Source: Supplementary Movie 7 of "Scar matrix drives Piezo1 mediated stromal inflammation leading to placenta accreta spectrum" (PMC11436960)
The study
The authors culture human endometrial stromal fibroblasts on a stiff, grooved, collagen-coated gel imitating a cesarean scar, or on a soft flat control gel, turn them into decidual fibroblasts (dESFs) with hormone treatment, and test how placental extravillous trophoblasts (EVTs) invade them.

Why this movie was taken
It tests the role in the fibroblasts of PIEZO1, which encodes a stretch-gated, calcium-permeable ion channel. EVT spheroids were placed on dESF monolayers on nanopatterned, scar-mimicking substrates. Left: dESFs given a scrambled control guide. Right: dESFs with PIEZO1 knocked down by CRISPR/Cas9 (PIEZO1 KD). Green marks the labelled EVT spheroid; the dye is not stated, and the small green spots elsewhere are not identified. The dESFs are not visibly labelled. The white line appears to be the traced spheroid edge used to measure area. "ETVs" on the right is probably a misprint of EVTs. Time-lapse, 11 frames, printed clock 0 to 20 h (about 2 h per frame). No scale bar; groove direction not stated.

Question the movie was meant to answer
Does knocking down PIEZO1 in the fibroblasts affect how the trophoblast spheroid spreads over time, and if so, how?

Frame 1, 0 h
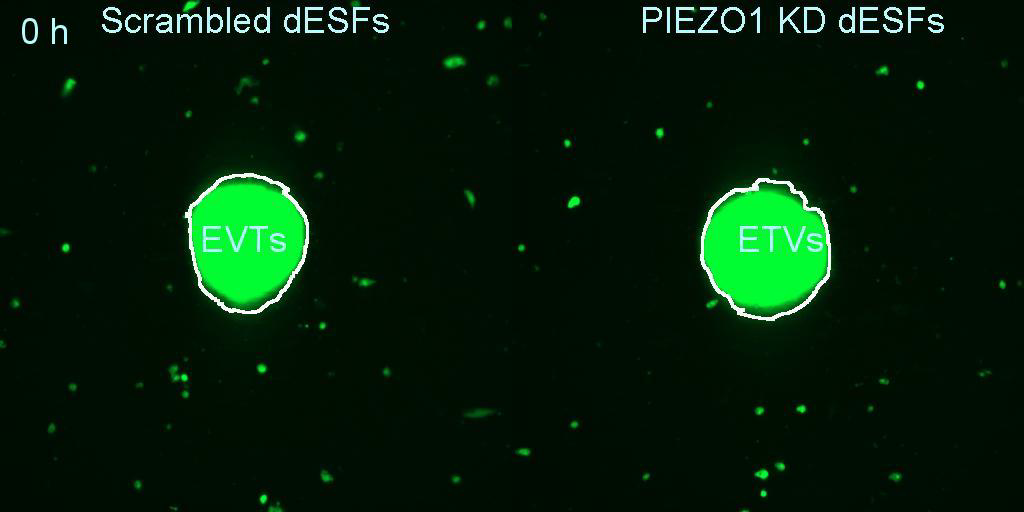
Two tissues of the maternal-fetal boundary meet here: a compact ball of extravillous trophoblasts, the placental cells that invade the uterine wall, resting on a monolayer of decidual fibroblasts, the hormone-differentiated stroma they must cross. In pregnancy, EVTs break their contacts with one another, grip matrix and stromal cells, and push in, while decidual cells partly permit and partly restrain them through matrix, secreted signals and contractile force. The stiff, grooved substrate mimics a cesarean scar, where trophoblast invasion can go abnormally deep. PIEZO1 lets calcium into a cell when its membrane is stretched, so it could tell the fibroblasts about that stiffness and, probably through actomyosin tension, change how well they resist or guide EVTs. Only the fibroblasts are edited, so any difference in spreading would have to be relayed to the EVTs by their unlabelled neighbours.

At 0 h neither spheroid has visibly begun to invade. Both are compact and of similar size, the control slightly tapered and the knockdown rounder, with smooth borders and no cells or strands reaching outward, so EVT cohesion still dominates over attachment to the stroma. The scattered labelled spots are present around both from the outset, so they cannot be counted as emigrated EVTs.

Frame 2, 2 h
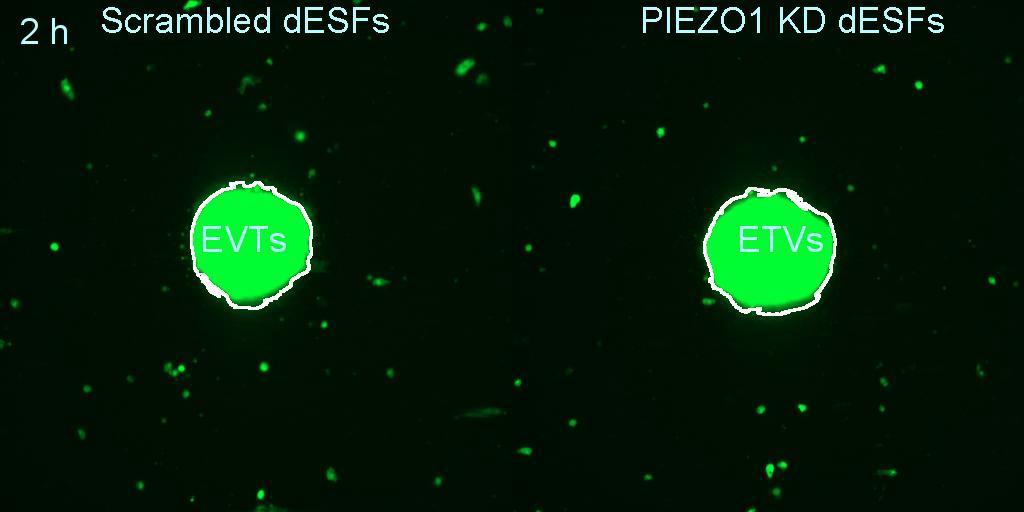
Neither spheroid has begun a measurable invasion by 2 h, and the EVTs are still held together by their contacts with one another. The control spheroid has rounded up, losing most of its earlier taper while covering about the same area. That fits a cohesive cell mass relaxing under its own cortical tension and settling onto the stroma, though a slight roll or tilt would look similar. The knockdown spheroid keeps its size and near-round form.

Both traced borders are a little more uneven, and a few faint specks now lie just outside the control's edge. These could be the first EVT protrusions probing the fibroblasts, but they are too small to separate from debris or tracing error. Early EVTs are probably building adhesions to matrix and decidual cells before they can pull outward. No effect of fibroblast PIEZO1 on spreading shows yet, so any difference must arise after this initial attachment phase.

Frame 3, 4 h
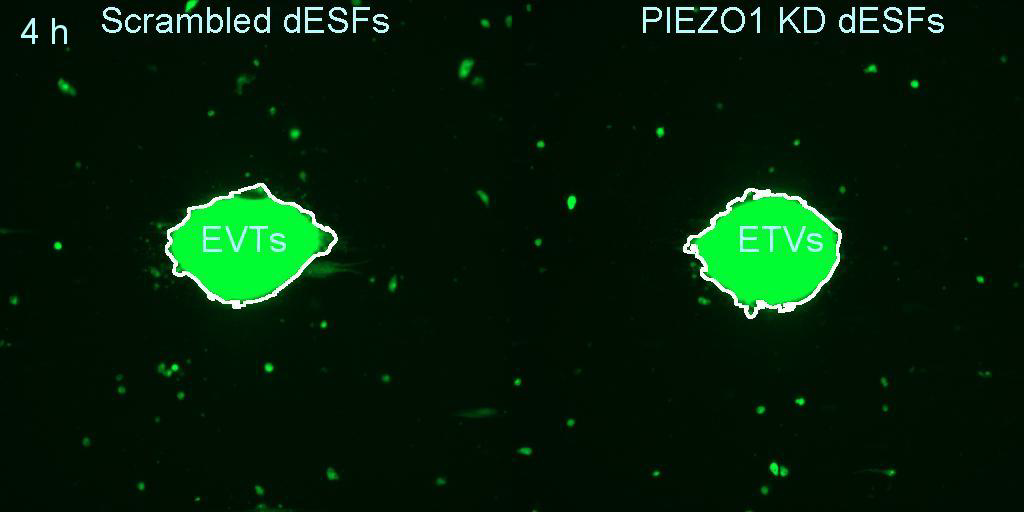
The EVTs have switched from holding together to pulling outward, and those on control fibroblasts lead. The control spheroid has lengthened by roughly 40% along one axis while its width across that axis barely changed, so it has become a pointed spindle. At one end a faint, elongated cell or protrusion with fine trailing strands lies along the same axis, where only a dim patch showed at 2 h. This suggests that some of the earlier specks were real EVT outgrowth, though not all need be.

Spreading along one axis implies guidance: EVTs are probably gripping fibroblasts or matrix aligned by the grooves. The groove direction is not given, but a lone labelled cell well away from the control spheroid has been stretched along this same axis since 0 h. The traced edge misses the thin strands.

The spheroid on PIEZO1-knockdown fibroblasts elongates along the same axis too, but by only 15-20%, mostly by drawing out a small point on one flank, and it stays rounder. The directional cue therefore appears to reach these EVTs. That fits stroma giving them less traction, but one early interval cannot separate this from spheroid variation.

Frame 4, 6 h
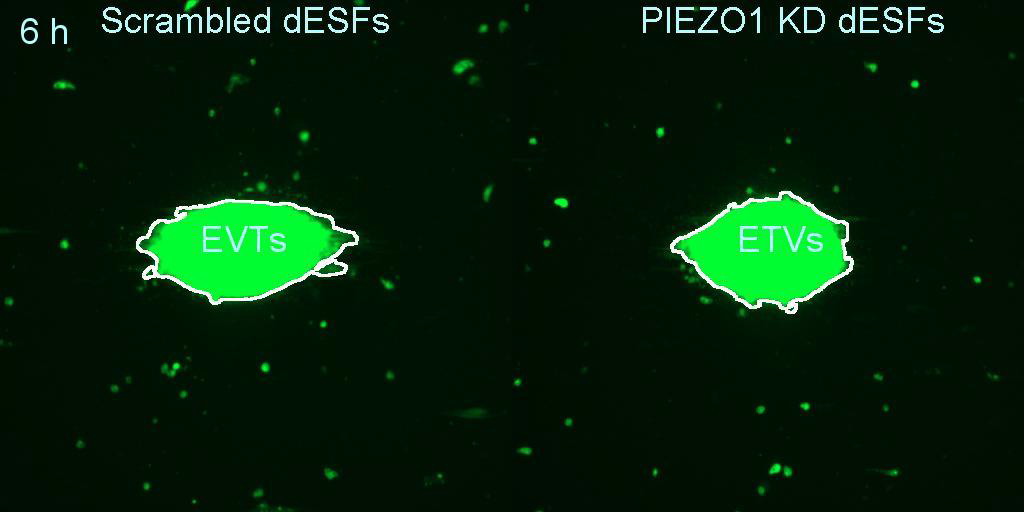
The EVTs on control fibroblasts are now pulling out from both ends of the spheroid, lengthening it by about another 30% while it narrows across. Its area grows by only about a fifth: the mass is being stretched along one axis more than it is spreading outward. Both tips are dim and ragged, as expected where the spheroid thins into a few cells advancing over the stroma. Traction from these leading cells, passed back through EVT contacts, probably draws in the flanks. The faint stranded cell seen at 4 h is no longer distinct; a small traced lobe lies near its place, so it may have retracted, faded or been overtaken.

The spheroid on PIEZO1-knockdown fibroblasts lengthens by a further 15% along the same axis, and now resembles the control at 4 h. Guidance persists, probably from grooves or aligned stroma, while elongation is slower or delayed. With one spheroid each, a late start remains possible.

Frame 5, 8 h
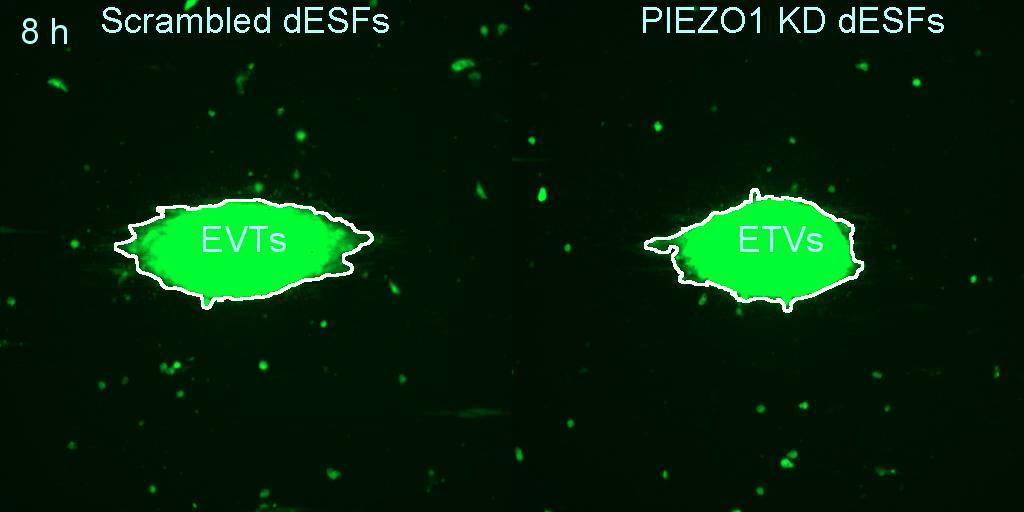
The EVTs on control fibroblasts are now advancing as broad fronts at both ends. The spheroid lengthens by about another 15% with its width nearly unchanged. The dense core still stretches by about a tenth and supplies up to half of the gain; the rest is a dim, streaked fringe beyond it. This fits cells starting to leave the multilayered mass and spread thinly over the stroma while cell contacts hold them together, so outward migration now adds to stretching of the whole mass. The separate lobe seen at 6 h has joined the continuous margin, as if the front caught up with it.

On PIEZO1-knockdown fibroblasts, the EVTs gain nearly 20% tip to tip, with much of it in one narrow strand on the same axis, so a leading cell or small group can move along the guidance cue. The body behind also lengthens by roughly 10%, only slightly less than the control's, so collective advance is under way here too. What lags is the fringe, which is still narrow: fewer EVTs have thinned out of the mass. This stroma may support less traction or yield less readily; a single spheroid cannot distinguish these from a delayed start.

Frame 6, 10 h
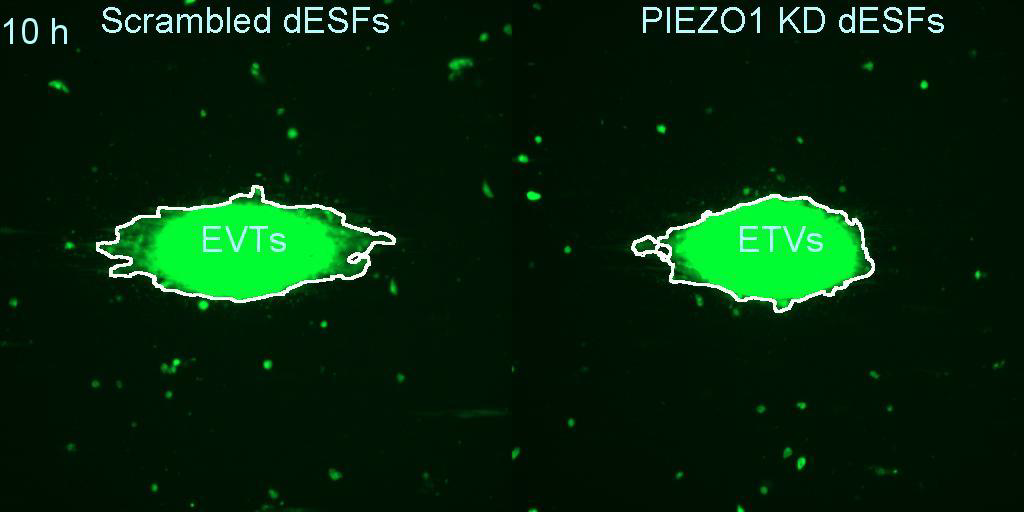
The EVTs on control fibroblasts now feed their fronts by thinning the mass behind them. The spheroid lengthens by about another 15% with little change in width, yet its dense core does not grow and may shorten slightly, so the gain lies in the dim, granular fringes at both ends. Cells are probably leaving the multilayered core and spreading over or between the fibroblasts. The fringe tips split into separate fingers, which suggests leader cells following parallel tracks and loosening contacts with their neighbours.

On PIEZO1-knockdown fibroblasts, the EVTs lengthen by roughly 10%, and a narrow dim fringe now borders both ends, beyond which the leading strand has moved farther out. The dense core is still lengthening, unlike the control's, so this mass continues to stretch while the control is already dispersing. Weaker traction or stromal yielding remains possible, as does a late start.

The little spikes on the flanks are probably nearby labelled spots caught in the traced edge: one on the control is now separate, and another has been included.

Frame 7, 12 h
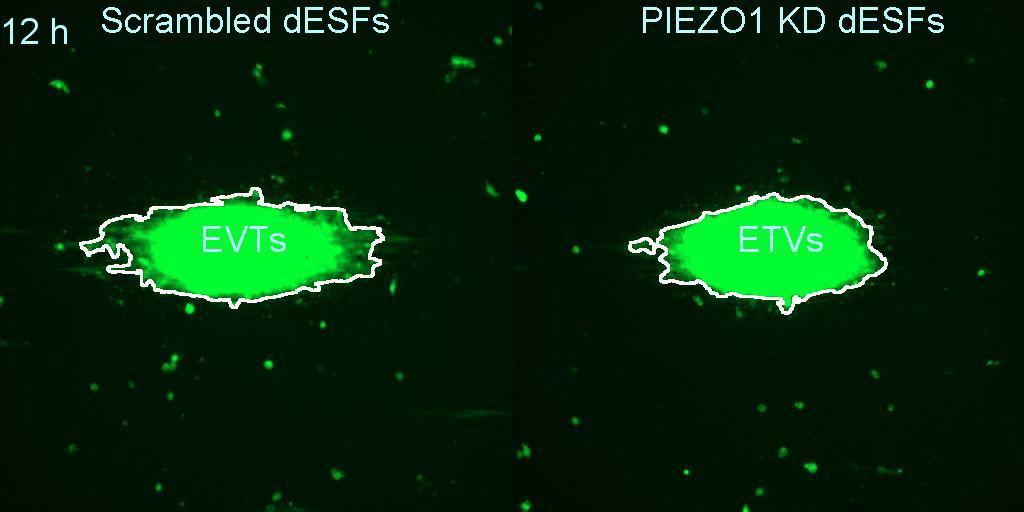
The EVTs on control fibroblasts are now widening their fronts behind thin leaders. The traced tip-to-tip length rises only about 2%, because one end pushes out while the longest finger at the other drops out of the trace. That finger has not pulled back: dim streaks persist in its place and reach slightly farther, and with such streaks counted the EVTs' reach grows by about 8%. Neighbours have drawn level behind it, leaving a broad, blunt front, so followers are probably catching up while leaders thin and dim ahead. Similar streaks run beyond the edge at the opposite end along the same axis, so the outline understates how far the EVTs reach.

On PIEZO1-knockdown fibroblasts, the EVTs gain about 6% tip to tip. The leading strand barely moves; the body behind it closes the gap and the opposite end advances to a point. The dense core lengthens slightly too, so the mass is still stretching as its fringe grows, much as the control did earlier. This favours slowed or delayed spreading over a complete block. The control remains roughly a fifth longer.

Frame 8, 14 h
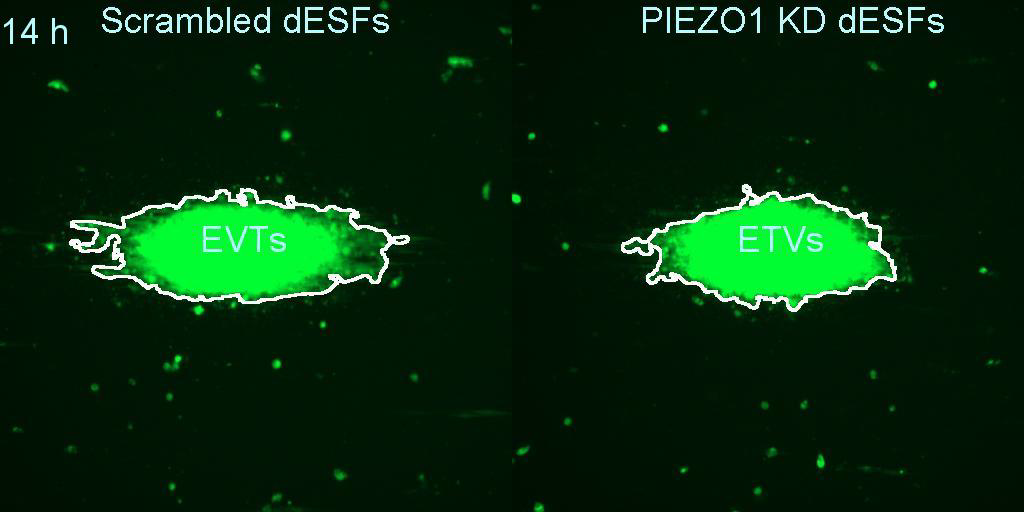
The EVTs on control fibroblasts have thin leaders bright enough to be traced at both ends. One end splits into separate prongs with a gap between them, and a thin finger leaves the other, lengthening the outline by about 12% with no gain in width. That finger lies where faint streaks already ran beyond the edge at 12 h, so part of the gain is outgrowth newly caught by the trace; with dim streaks counted at both times the reach grows about 6%. The broad front behind also moves on, as expected if leaders grip and pull while followers keep pace.

On PIEZO1-knockdown fibroblasts, the outline gains about 6%, as before, and dim outgrowth beyond it carries the reach somewhat farther. The body again advances more than its leading strand, one fringe becomes granular, and the core still lengthens slightly, so cells are probably beginning to leave it. The control's outline is now nearly a quarter longer, but with the dim streaks counted its lead stays at about a fifth.

A labelled spot ahead of each strand-bearing front also shifts outward; it may be a motile cell or ride on moving stroma.

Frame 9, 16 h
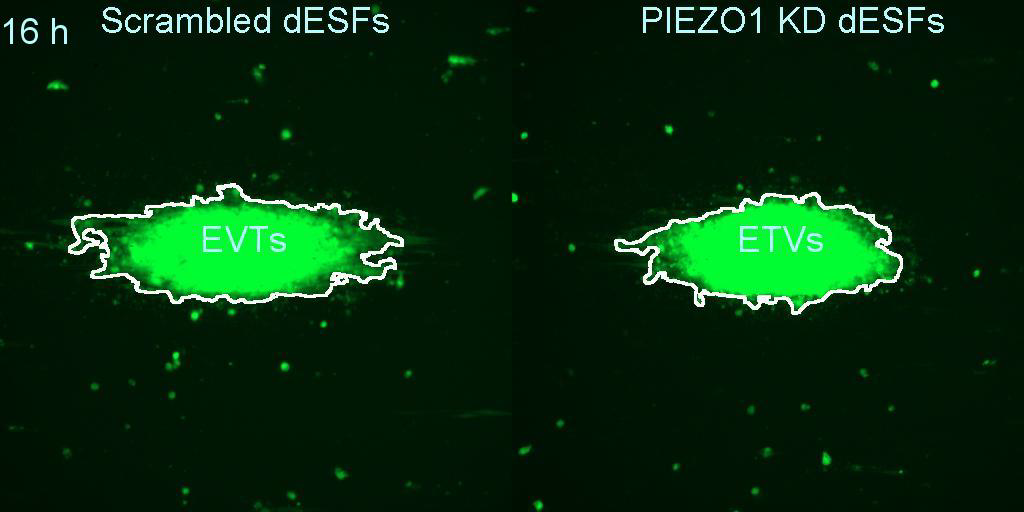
The EVTs on control fibroblasts keep advancing mainly as a broad front while their leaders change places. The outline's tip-to-tip length is unchanged within tracing error, but the broad dim front behind the tips moves out by roughly 5-9% and faint streaks beyond the outline reach farther. At one end, followers have partly filled the gap between the prongs. At the other, the blunt front splits into two fingers as the single leader loses its head start. The dense core keeps its extent but becomes more granular at its ends, so cells probably keep leaving it.

On PIEZO1-knockdown fibroblasts, the EVTs gain about 4%, now mostly in granular fringe while the core holds its length, the pattern the control showed at 10 h. The control's outlined lead shrinks to roughly a sixth, but this is largely because its trace misses dim outgrowth; counting that, it stays about a fifth or more. The knockdown still looks delayed or slowed rather than blocked.

The spot ahead of the control front moves well outward again, but its knockdown counterpart drifts slightly back, weakening my link to advancing fronts. Several spots shift independently along the spheroid axis, so some are probably motile cells following the same guidance.

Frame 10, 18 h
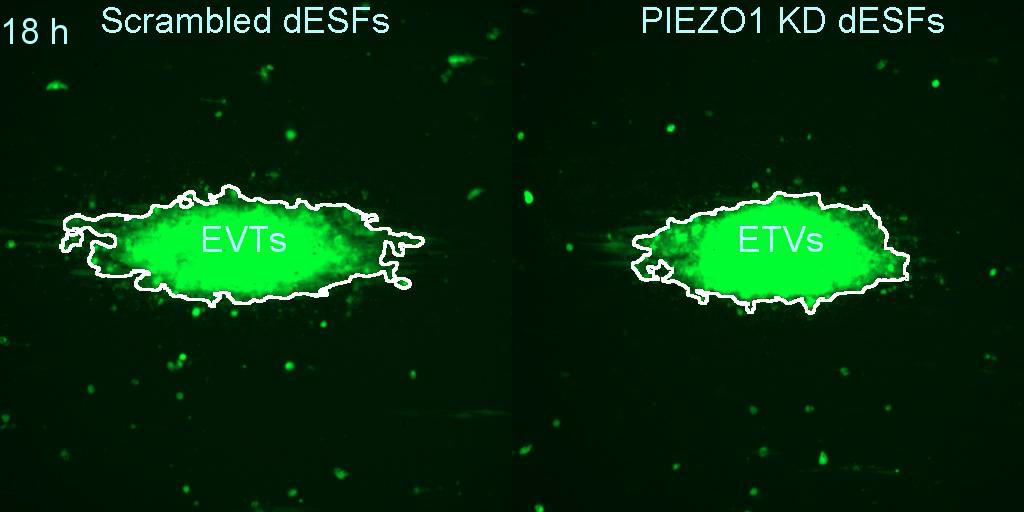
The EVTs on control fibroblasts continue to advance, their outline lengthening by about 9% with no gain in width. At one end, followers fill the notch between the two fingers while one finger lengthens along a streak already visible at 16 h, so much of this gain is outgrowth newly traced; with dim streaks counted the reach grows about 4%. The small lobe beside it is a labelled spot that stayed put and was reached by the outline, so it is not new outgrowth. The dense core shrinks by roughly a tenth and breaks into granules, consistent with cells loosening contacts and feeding the front.

On PIEZO1-knockdown fibroblasts, the outline shortens by about 4%, but the EVTs do not retreat. The leading strand has given way to a dim fan of parallel streaks outside the trace that reaches farther than before, as if several thin cells or protrusions had joined or replaced the leader. The opposite end edges outward too, so the true reach grows by at least 4%. The dense core now shortens and becomes granular on the fan's side: dispersal has begun here, and it feeds outgrowth.

The control's outlined lead jumps to nearly a third, but counting dim outgrowth it stays near a fifth, so the jump comes from tracing.

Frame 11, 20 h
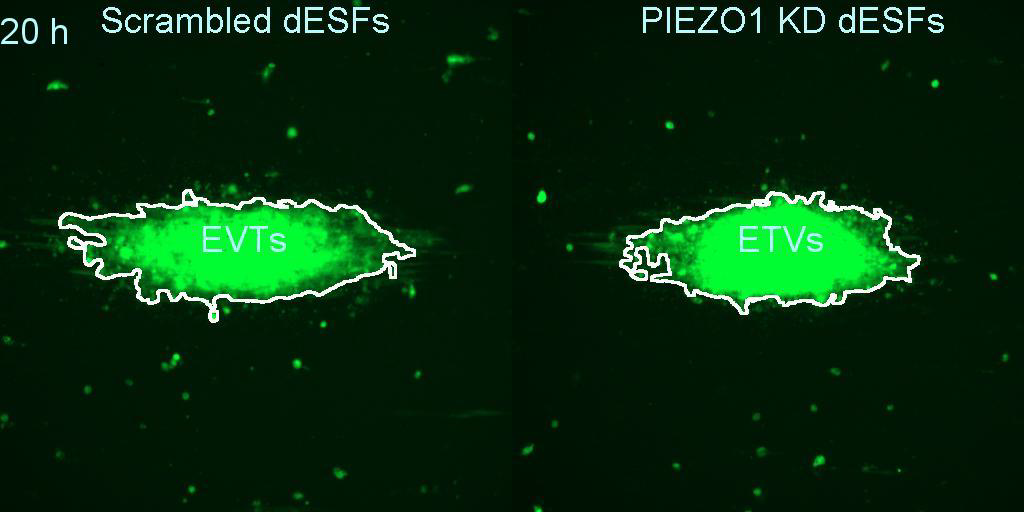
The EVTs on control fibroblasts are consolidating and dispersing while their thinnest leaders still creep outward. The outline's length stays the same within tracing error as followers fill in behind one finger, making a tapered front, while the prongs at the other end hold. Dim streaks lengthen beyond both ends, adding about 5% to the reach. The core becomes mottled and loses another tenth of its dense area, consistent with cells continuing to thin out of it. The new flank spike is a captured labelled spot.

On PIEZO1-knockdown fibroblasts, the outline lengthens by about 8%. Part of this is patchy outgrowth re-entering the trace beside the persistent fan of streaks, but the opposite end also advances to a point. The core stays denser and more even than the control's, about half of its outlined area against little more than a third.

The control's outline is nearly a fifth longer, as is its reach with dim outgrowth counted. Over 20 h, EVTs on knockdown stroma spread along the same axis but later and less far, probably because its mechanics or signals support less invasion. One spheroid per condition cannot establish this, and neither calcium nor force was measured.

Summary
Extravillous trophoblasts (EVTs) leave a cohesive spheroid by gripping the decidual stroma and matrix, and the stroma governs how readily they advance. Both spheroids were compact at 0 h and had not spread at 2 h, probably while adhesions formed. By 4 h the EVTs on control fibroblasts had lengthened about 40%, pulling the mass into a spindle; those on PIEZO1-knockdown fibroblasts had lengthened 15-20% along the same axis. The control's flanks drew in as its ends advanced, so the mass first stretched. On control stroma a dim fringe spread from about 8 h and the dense core stopped growing by 10 h, probably as cells thinned out of it. On knockdown stroma the core kept growing until about 14 h and shrank clearly only from 18 h. Control leaders thinned into streaks ahead of the trace and followers filled in behind. By 20 h the control had reached nearly three times its starting length with a mottled core, the knockdown about 2.3 times with a denser core. Fibroblast PIEZO1 probably favours this invasion, but calcium and force were not measured.

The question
The movie answers partly. EVTs spread less on PIEZO1-knockdown fibroblasts: spreading is slower, covers less ground and disperses the core later, but it is not blocked. The spheroids start similar, the knockdown slightly larger, differ by 4 h, and at 20 h the control is nearly a fifth longer. Area grows about twofold in the control against 1.6-1.7-fold. A late start alone does not explain this: the knockdown needed the last 10 h for lengthening that the control made in roughly 3-6 h, depending on how dim an edge is counted. The swings in lead at 14-18 h are mostly tracing, because dim streaks enter and leave the outline. There is one spheroid per condition, although a scrambled-guide spheroid in the paper's Movie 4 also reached about three times its starting length. No soft or flat substrate is shown here, so the effect cannot be tied to scar mechanics.

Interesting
First, the direction is informative. Decidualization is reported to limit trophoblasts through matrix and actomyosin force [PMC12373941], and Piezo1 calcium entry raises contractile force in bladder fibroblasts [PMC10667826]. If PIEZO1 mainly powered such a barrier, knockdown should let EVTs in faster; it did not. Lost traction or a lost secreted cue fits better: Piezo1 drives IL-6 secretion in cardiac fibroblasts [PMC6873183], and in Movie 4 NFKB1 knockdown in the fibroblasts gave a similar shortfall. Confidence is low; conditioned-medium rescue alongside traction maps would separate these.

Second, the length gap between the outlines was as large at 10 h as at 20 h, so stromal PIEZO1 may matter most for early stretching. Confidence is low, because the Movie 4 control kept gaining faster after 10 h; acute PIEZO1 block before or after 10 h, with EVT-only controls, would test it.

Third, knockdown spheroids kept the same axis, and separate labelled spots also shifted along it. Guidance may come from grooves or aligned stroma without needing much fibroblast PIEZO1. Confidence is moderate, since residual channel may remain; rotating the grooves while imaging labelled fibroblasts would test it.

Fourth, the knockdown core at 20 h resembles the control's at about 14 h, so its density may reflect delayed dispersal rather than stronger EVT cohesion. Bright signal hides thickness; confocal volumes, E-cadherin staining and longer imaging would help.

